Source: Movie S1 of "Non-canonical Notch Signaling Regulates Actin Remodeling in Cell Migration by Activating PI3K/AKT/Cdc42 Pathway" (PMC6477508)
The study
The authors use two human triple-negative breast cancer cell lines, MDA-MB-468 and MDA-MB-231, to ask whether and how Notch signalling affects cell migration, membrane protrusions and the actin cytoskeleton. Their main tool is DAPT, a gamma secretase inhibitor that blocks Notch activation.

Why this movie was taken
It is the untreated control (no DAPT) for MDA-MB-468; companion movies show DAPT-treated MDA-MB-468 and both conditions in MDA-MB-231. Cells were plated on 35 mm dishes in medium with 10% serum and moved to L15 medium 2 h before imaging at 37°C on a spinning disk confocal workstation. The view is a single greyscale panel that looks like transmitted light; no fluorescent marker is mentioned for it. Images were taken every 15 min for 12 h, with 20 z-planes 4 µm apart; how the planes were combined is not stated. The file has 162 frames but only about 50 distinct images, so many are repeats. No clock or scale bar is visible in the first and last frames.

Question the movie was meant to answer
How do the shape, the edge protrusions and the position of an untreated cell behave over 12 h?

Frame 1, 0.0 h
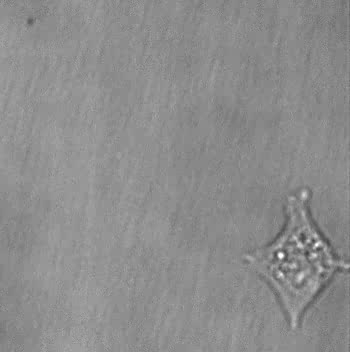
A single MDA-MB-468 breast cancer cell sits on the dish with no neighbour in view, so it can spread and move without visible cell contacts. A cell like this normally migrates by polymerising actin to push its edge outward, anchoring the new edge through integrin adhesions, and using myosin to pull the body forward and release the rear. The study asks whether Notch feeds into this machinery. Gamma secretase frees the Notch intracellular domain to act in the nucleus, and DAPT prevents that step; this cell has no DAPT, so it sets the baseline. The movie reports shape and position, not Notch activity itself.

At the start the cell is spread, under tension and without a clear front. Its body is drawn into four tapered arms, one running out of view, and the edges between them curve inward, as expected when a contractile cortex is stretched between a few firm adhesions. No broad lamellipodium is visible. One arm ends in two tips, one bearing a round, refractile knob that could be a bleb, a retracting protrusion or attached debris. Refractile granules, probably vesicles and lipid droplets, crowd the centre and hide the nuclear outline. One frame cannot show which arms are growing or retracting.

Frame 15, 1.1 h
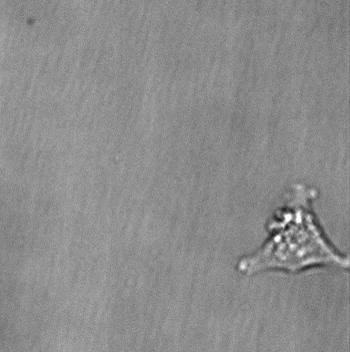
The cell has broken its four-armed symmetry by letting go of one side, after an hour in which its arms came and went. The arm opposite the forked one first collapsed to a blunt edge by 0.3 h, regrew past its original length by about 0.6 h and was still extended at about 0.9 h. By 1.1 h it is gone, leaving a shallow, inward-curved edge strung between the two lateral arms. An arm that is lost and rebuilt this fast was probably held only by weak, renewable adhesions, and its final loss fits their giving way as cortical tension, probably from myosin, pulled it in. The granules have shifted toward the forked end, so the body is moving that way and the released side is acting as a rear.

The forked end became active well before this final release. From about 0.3 h, thick, high-contrast folds pile up at the base of the forked arm, probably actin-driven ruffles, though clustered blebs could look similar, and its tip broadens into a small, irregular pad. This fits an emerging front, but doesn't prove that it triggered detachment. The lateral arms weren't steady tethers either: both had shrunk to short, knobbed remnants at about 0.8 h before reaching out again. Now they hold the cell, one ending in a rounded tip.

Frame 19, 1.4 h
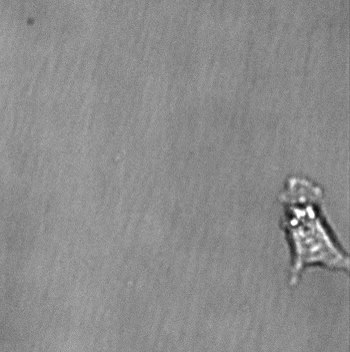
The cell has given up a second anchor and put its protrusion into one end, so it now has a clearer front-rear axis. The lateral arm with the rounded tip is gone, and that flank has drawn in to a steep, nearly straight edge. Adhesion failure followed by actomyosin recoil would explain this. The body is narrower and its outline more contrasted, probably because the same volume now stands taller on a smaller footprint.

At the forked end, the small pad has filled out into a broad, lumpy cap that reaches slightly further forward, while the folds on the adjacent flank have mostly gone. This is probably an actin-driven lamella with ruffles, though its knobs could include blebs. The granular body has advanced little, so the cell is mainly reshaping.

A thin tail now trails from near the small cusp in the earlier rear edge. It may be a residual attachment there, the swung remnant of the lost arm or a new protrusion. The other lateral arm still holds.

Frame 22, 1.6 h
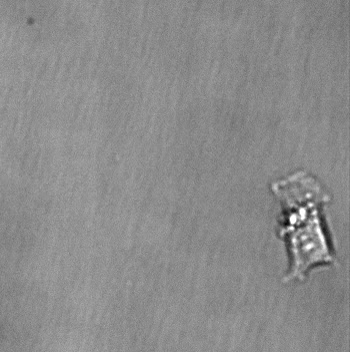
The cell has lost its last long lateral arm, the one that ran out of view, and now lies as a compact column between a spreading front and a short rear. That arm has shortened to a blunt corner with a faint thread beyond it, possibly a retraction fibre left on the dish. The loss fits adhesion failure followed by actomyosin recoil, although the arm's tip was never in view. The flank it had stretched now runs nearly parallel to the opposite one.

The front cap has widened and moved slightly forward, and its knobs have given way to a flatter, low-contrast sheet with a rim and two projecting corners. This favours an actin-driven lamella over blebs, with the corners probably adhesion sites. Small folds or blebs have also enlarged on the flank beside the refractile granules.

The granular body has hardly advanced, so traction has not yet become net movement. The tail has splayed into two short tips, so the rear probably still holds there; small new protrusions are also possible.

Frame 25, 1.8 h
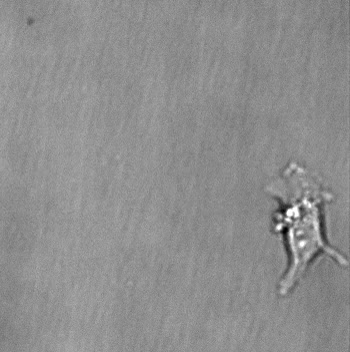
The cell is pushing out at both ends, so the front-rear axis it had gained is less settled. At the presumed rear, the two short tail tips have given way to one thicker process that reaches further out. The blunt corner has also sent out a slender arm past its earlier edge, roughly along the faint thread. Passive stretching of a held rear would leave the tips in place. Because they moved outward, the cell is probably extending them with actin, perhaps reusing a retraction fibre as a track. This corrects the earlier reading of the tail as mainly a residual attachment. The rear edge between them has pulled inward, so contraction continues there.

At the front, the lamella has thinned and become uneven, advancing at a knobbed central tip and one corner with a recess between. Rounded knobs on the flank stand out further and look more like blebs than folds. The granular body has shifted only slightly, mostly sideways, as expected if opposing ends pull against each other.

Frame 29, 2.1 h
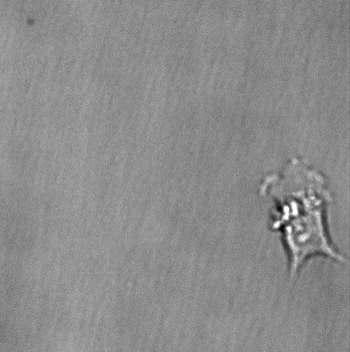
The cell has resolved its two-ended pushing in favour of the front. The lamella has filled the recess between its central tip and the corner, and its rim has advanced a little along most of its width. The corner on the side of the knobs now carries a curved, thickened band, probably an actin-driven ruffle folding up at the edge. Such broad, coordinated filling fits branched actin growth better than blebbing.

At the rear, the thick process has shortened, swung inward and sharpened to a fine point, so it was a short-lived extension. The slender arm has thinned, but its tip has hardly moved, suggesting that an adhesion still holds there. The rear edge between them now forms a smooth inward arch, as expected when contractile cortex, probably driven by myosin, pulls between two anchors. The inner granules have moved slightly toward the front, a hint that traction is beginning to carry the body. The flank knobs persist with altered shapes, so their identity remains uncertain.

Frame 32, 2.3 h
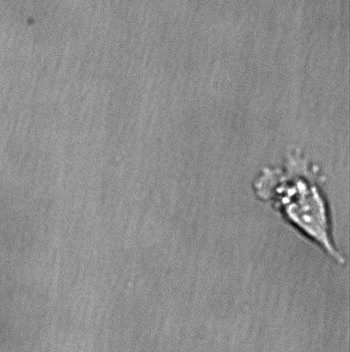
The cell has released one of its two rear anchors, and its body has now clearly moved forward. The process that had sharpened to a point is gone, and the arched rear has collapsed into a teardrop tapering to a single tail. This fits adhesion failure followed by actomyosin recoil, with the remaining load shifting to the slender arm. That arm's tip has stayed in place while the inner granules moved frontward, so it is now probably a stretched tether rather than an active protrusion.

The granular body has advanced into the base of the lamella faster than the lamella's central tip has moved out, so the cell is taking up ground it had already covered. The front has meanwhile split. The corner with the curved band has become a rounded, ruffled lobe reaching sideways, the central sheet has narrowed, and the opposite corner has withdrawn to a few knobs, perhaps retraction remnants. The two remaining lobes may be competing to set direction.

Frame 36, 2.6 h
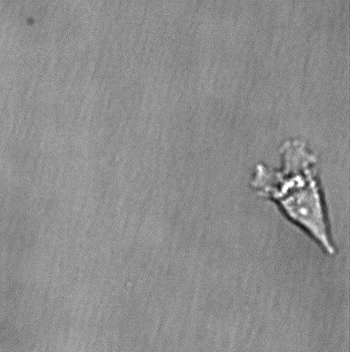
The cell is now translocating as a unit: its front, body and rear have all moved the same way for the first time. The tail tip, fixed until now, has come forward and the tail is shorter. It still tapers under tension instead of rounding up, so its adhesion probably slid or peeled and re-gripped; full release would more likely have let it recoil into the body. The inner granules have advanced less than the tail tip, so the cell body is shortening from behind.

At the front, the central sheet has moved out and widened into a flat fan, while the sideways lobe has lost its rounded rim and become smaller and angular, with one thick corner, perhaps a folded ruffle. The central sheet seems to be winning the competition. It has also spread over the ground where the knobs stood, which weakens their reading as retraction remnants. The refractile knobs have gathered into a band across the lamella's base, probably folds or vesicles where the thick body meets the thin sheet.

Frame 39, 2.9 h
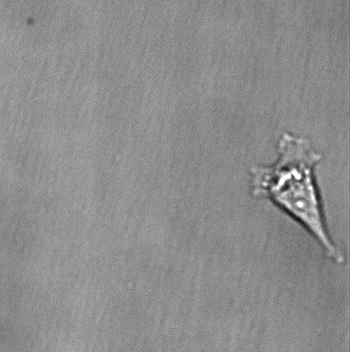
The cell is lengthening: its front and body keep advancing while the tail pushes out again in the opposite direction. The tail tip now lies beyond its previous position and ends in a small, faint, uneven foot. A passively held tether would stretch without its tip moving rearward, so the cell has probably extended the tip with actin, perhaps along a retraction fibre. This weakens the earlier view that the rear had begun to follow as a unit; that shortening was temporary.

At the front, the central sheet has moved out slightly and now has projecting corners with inward-curved edges between them. This suggests adhesions hold the corners while contraction draws in the edge between. The sideways lobe has lost its thick corner and flattened into a thin, short-spiked sheet, as expected if a ruffle has subsided. It has kept its reach, so it hasn't yet lost to the central sheet. The refractile band and inner granules have moved forward together, so traction still carries the body.

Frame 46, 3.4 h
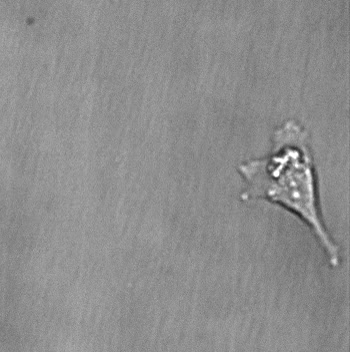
The cell is now investing in both competing fronts while its body keeps moving up behind them. The sideways lobe first widened behind a beaded rim, then drew in between two corners that reach further out, one ending in a refractile knob. Actin growth followed by contraction between adhesions at the corners would explain this order. Its gain weakens the earlier impression that the central sheet was winning.

The central sheet has crept forward but lost its far corner and become narrower. Refractile granules have gathered into a rounder cluster and advanced further than the sheet's tip, so the thick body is moving onto lamella already laid down.

The tail has thinned into a longer stalk as the body pulled away. Its foot first splayed slightly, then became a single knobbed tip displaced sideways, with little net forward movement. The rear probably swung or re-gripped without releasing fully, leaving the cell stretched among three anchored regions.

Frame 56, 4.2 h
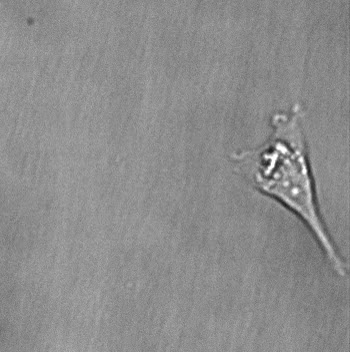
The cell is stretching along its front-tail axis more than it is travelling. The tail tip has crept further rearward, splaying at about 3.9 h into a two-pronged foot that then narrowed again as the tip shifted sideways. This stepwise outgrowth, with the body not retreating, again fits actin-driven extension of the rear better than a passive tether. The rear is probably still adhesive, which would limit net movement.

The central sheet has advanced, first as a rounded rim, then as a narrower sheet with a leading tip and a curled knob beside it, probably a folding ruffle, though a bleb is possible. The sideways lobe lost its refractile corner, became beaded, then thinned to a faint sheet edged by one slender process. It reaches slightly further but on a narrower base, so it is weakening as a broad lamella.

Even so, the refractile cluster has shifted mainly toward that lobe, while the rearmost large granule hardly moved. The body is therefore probably still pulled between both fronts and the tail.

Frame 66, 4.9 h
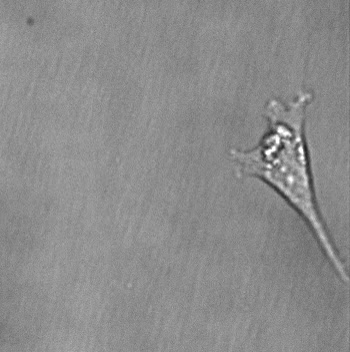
The cell is pulling its body toward the central sheet while the rear stays stretched out. The refractile cluster and the rearmost large granule, which had lagged, have moved forward together and by about as much as the sheet's leading tip. The whole body is therefore being carried, probably by traction on the sheet's adhesions plus myosin contraction. This ends the earlier drift toward the sideways lobe.

The sheet lost its curled knob first, then grew out as two corners with a notch between them. That fits a ruffle that flattened before new actin growth, although a bleb could also have come and gone between frames.

The sideways lobe has thickened from a single knobbed process into a two-tipped sheet, so it is not simply fading as I suggested, but it has barely gained reach. It probably acts more as a side anchor than a leading front.

The tail now runs out of view, still thin and straight, so the rear has not released; its tip can no longer be followed.

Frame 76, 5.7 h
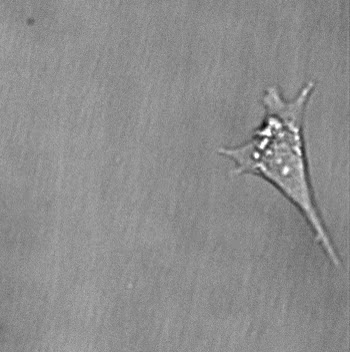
The cell is moving forward again, this time with its rear following. The tail tip has come back into view and drawn steadily toward the body, while the granules advanced mostly in the direction of the central sheet. The tail stays straight and tapered, so its adhesion is probably sliding or peeling under myosin-driven tension; full release would more likely let it snap in. A small spur on its side could be membrane gathering as it shortens, or a minor new protrusion.

At the front, the cell has turned the central sheet into two arms. Their tips kept advancing while the notch between them barely moved, leaving a smooth inward arch. Growth is therefore concentrated at the corners, probably at adhesions, while contraction holds back the edge between. One arm is a slender spike; the other narrowed to a knobbed finger, then spread into an irregular pad. The side lobe has also lengthened its upper tip, so it is still exploring as well as anchoring.

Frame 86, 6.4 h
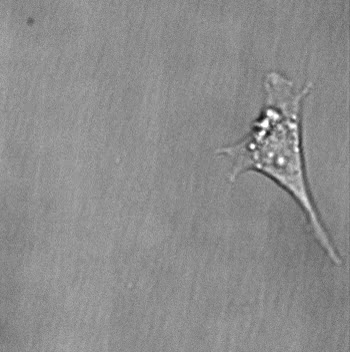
The cell is rebuilding a broad front from one of its two arms while the body creeps forward and the rear holds. The arm that had ended in a pad first thinned to a spike, then widened again and grew into a flat, square-ended sheet that also filled part of the notch. This order fits a brief collapse followed by renewed branched actin growth. The other arm swelled into a knobbed pad at about 5.9 h, then slimmed without extending its reach, so it probably now serves more as an anchor.

The granules have moved steadily toward the new sheet, but the tail tip has hardly shifted, so the rear adhesion has stopped sliding or peeling for now. The tail's spur broadened into a small flap and was then absorbed, leaving a thicker tail; that favours a short-lived protrusion over membrane simply gathering.

The side lobe's lower tip has lengthened and turned rearward, while its upper tip barely moved, so the lobe still probes and probably pulls sideways.

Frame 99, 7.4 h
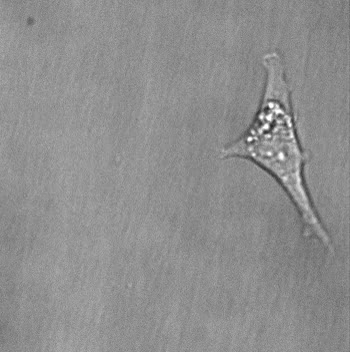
The cell has concentrated its forward growth in one arm by giving up the other. The square-ended sheet advanced steadily while narrowing into a tapered lamella with a small, thickened, two-cornered tip, so extension continued over a shrinking width. The competing arm thinned to a faint remnant, re-spread as a short web by about 6.9 h, then collapsed to a refractile knob and disappeared, leaving a straighter flank. Adhesion failure and actomyosin recoil probably ended its anchoring role.

The granules moved forward much less than the leading tip, so the cell is stretching more than translocating. At the rear, the tail tip drew in, re-extended nearly to its earlier position, then shortened again with a faint thread beyond it. Contraction and actin-driven regrowth, perhaps along a retraction fibre, may be alternating, so the rear pause I noted was temporary.

The side lobe lost its lower tip early and is now a single tapered process, probably still a side anchor.

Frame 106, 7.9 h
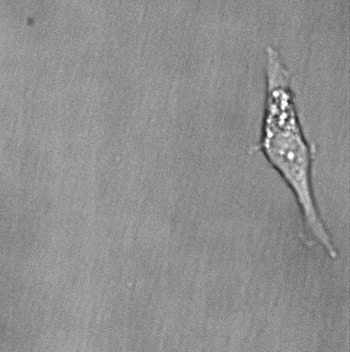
The cell has largely given up its side anchor and become a spindle strung between front and tail. The side process shortened first, then was reduced to a fine thread, while its broad base drew into the body. The large rear granule shifted away from that side with almost no forward movement, just as the process collapsed, so the process was probably bearing load, and its adhesions weakened until actomyosin tension drew the body in. The thread may be a retraction fibre. The opposite flank has pushed out a small, blunt bump, which may add a weak pull of its own.

The front granules also shifted away from that side but moved forward as well, so the body is lengthening more than travelling. A rounded, granule-poor area behind them may be the nucleus.

At the front, the lamella widened into a square-ended sheet, then one corner retracted while the other crept on as a point, so the wider front did not last. The tail tip re-extended slightly, then held with a small knob, probably still adherent. A fine curved filament beside the tail could be a thin protrusion or retraction fibre.

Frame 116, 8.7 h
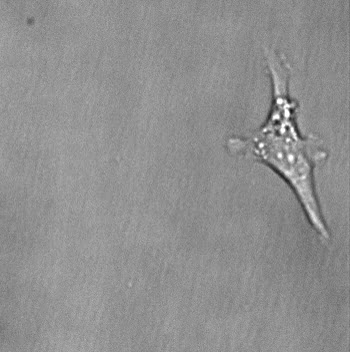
The cell has dropped its spindle shape and is spreading sideways again, rebuilding the side anchor it had almost given up. The remnant thread first thickened, then at about 8.5 h opened into a ruffled sheet, and now forms a paddle on a thin neck. A group of granules has moved into its base as the body flattens there, so actin-driven regrowth has probably gained some adhesion. The opposite flank has also sent out small, blunt protrusions.

The long axis contracted only after this side growth began. The front crept forward as a blunt tip, then a spike, before returning to about its earlier reach as a faint, narrow sheet. The curved filament beside the tail grew into a second prong, favouring a protrusion, but by 8.7 h both prongs were gone and the tail had shortened. The front granules slipped rearward while the large rear granule barely moved, so actomyosin tension is probably shortening the cell from both ends, with no net forward movement.

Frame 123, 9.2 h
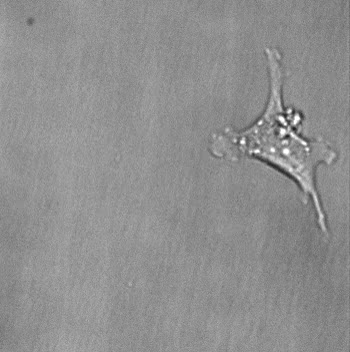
The cell keeps spreading sideways, turning from a spindle into a four-armed shape much like its start. On the side that had re-formed its anchor, the paddle lost its thin neck and grew into a broad, ruffle-edged sheet; granules have followed into its base. The blunt protrusions on the opposite flank filled in to form a second sheet with a drawn-out corner. This coordinated filling suggests branched actin growth at both flanks.

The long axis lost bulk more than reach. The front thinned to a spike, leaving a small knob beside it, then regained a narrow, two-cornered tip without advancing. The tail first lengthened, then shortened to about its earlier reach as a thin stalk with a small spur at its root, probably a retraction remnant. Front granules slipped rearward while the large rear granule moved slightly forward and toward the re-formed anchor, so actomyosin tension is probably compacting the body between four anchors. The refractile knobs bulging beside the front arm could be folds, blebs or crowded vesicles.

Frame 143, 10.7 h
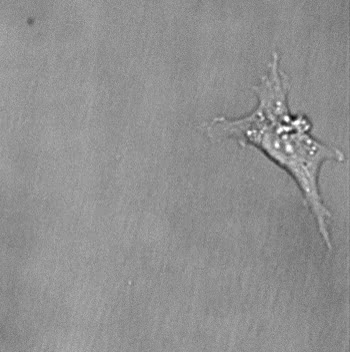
The cell is holding its ground between four anchors while shifting its spreading back toward its long axis. The sheet on the re-formed anchor side curled into a ring-like ruffle, opened into a notched, faint sheet by about 10.0 h, then narrowed to a thin, hooked arm. The opposite sheet extended and tapered to a knobbed point. Both arms kept or gained reach while losing width, so their tips probably stayed adherent as actomyosin contraction drew in the edges between them.

The front forked, shortened and became a spike before its base broadened from about 10.5 h into a jagged sheet, probably through renewed actin growth. Small granules entered that base, while those near the re-formed anchor moved inward. The tail re-extended early and its root filled in, suggesting cytoplasm flowed there too. The large rear granule barely moved, as expected if opposing pulls nearly balance, so there is almost no translocation. The refractile bulge persists, favouring crowded vesicles or folds, although repeated blebbing remains possible.

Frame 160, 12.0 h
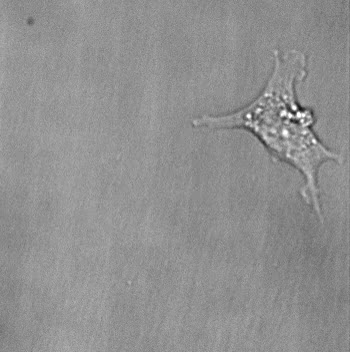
The cell ends the movie by breaking its four-anchor stalemate at the tail, letting the body move forward again. The tail first thickened while its tip held, then thinned and drew in steadily from about 11.3 h. The large granule had already been creeping forward and made its biggest step as the tail shortened most, between 11.8 and 12.0 h. This timing fits actomyosin tension pulling the body forward as the rear adhesion slid or peeled. A small flap beside the tail may be gathered membrane or new protrusion.

The front gained width more than reach: its jagged base narrowed, then a hooked side process grew and filled in beside the spike, probably through branched actin growth, leaving a two-cornered sheet. The opposite-flank arm collapsed to a knob, regrew within about 15 min and then shortened, so I overstated its tip as a lasting anchor. The re-formed anchor remodelled its tip into a longer, straighter arm. Across 12 h, this untreated cell kept replacing protrusions, but its body advanced only intermittently.

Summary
The cell crawls by extending actin-driven protrusions, anchoring some of them and contracting its cortex between the anchors. Its body moved in its largest steps when a rear anchor let go. Actin, myosin and adhesion are inferred here from shape alone.

It began as a four-armed cell under tension, with arms that collapsed and regrew within the first hour. Between 0.9 and 1.6 h it lost most of its arms and built a broad lamella at one end, and by 2.3 h it had dropped one of two rear anchors and moved forward behind a single tail. From 2.9 to 4.9 h it stretched between two competing fronts and a re-extending tail, while its body crept forward more slowly, pausing at about 3.6–4.2 h. The body kept advancing as the tail shortened, around 5.7 h, then nearly stalled from about 6.9 h, although the front still lengthened into a spindle by 7.9 h. From about 8.2 h it spread sideways, returned to a four-armed form by 9.2 h and made little headway until the tail shortened again after 11.3 h. Net movement was roughly one starting cell length, about four fifths of it before 7.4 h, while a background speck stayed put.

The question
This movie answers the descriptive question clearly for this one cell, but only partly for untreated MDA-MB-468 cells in general. The cell's shape cycled from four-armed (0.0 h) through front-and-tail forms (2.1 and 4.2 h) and an elongated form (7.4 h), then back to multi-armed (12.0 h). Its edge kept replacing protrusions, often within one or two 15 min intervals, so brief events were probably missed. Its position shifted persistently toward one end but unevenly: fastest around 2 h, slower to 6.9 h, almost not at all to 10.7 h, then forward again. The movie says nothing by itself about Notch. In the companion DAPT movie, two cells stay broad with edges that ruffle on several sides, and each shifts by less than a fifth of its width. They also started rounder, and three cells cannot establish a drug effect.

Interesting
The tail repeatedly grew rearward (about 2.9, 3.6–4.2, 6.9 and 8.9 h) without the body retreating far. The rear may be a second protrusive pole that slows migration. In the related line MDA-MB-231, the rear normally keeps RhoA activity high and Rac1 low until waves of GTPase activity arrive from the front (PMC7380942), so such a wave could be one source. I am moderately sure of the growth, unsure of the cause; imaging labelled actin and paxillin with a Rac1 sensor, with Arp2/3 or formin inhibition, would separate growth from stretching.

Protrusions seemed to compete. Side growth restarted by 8.2–8.5 h, before the long axis contracted at 8.7 h. The four-armed shape did not itself stop the body, because the stall began up to two hours earlier, in the elongated cell. Limited actin, or membrane tension, could couple distant edges; in neutrophils, protrusion raises membrane tension, which inhibits actin assembly at a distance and prevents secondary fronts (PMC4900667). I am fairly sure of the order, unsure of the cause; local optogenetic Rac activation plus a membrane tension probe could test it.

Refractile granules gathered toward the front by 4.2 and 7.4 h, with a possible nucleus behind them, then bulged at a flank from about 9 h to the end. They could be vesicles whose position follows cell polarity, or partly folds or blebs. My confidence is low; lysosome, lipid, membrane, nuclear and centrosome markers would identify them and show whether they relocate before or after a change of front.

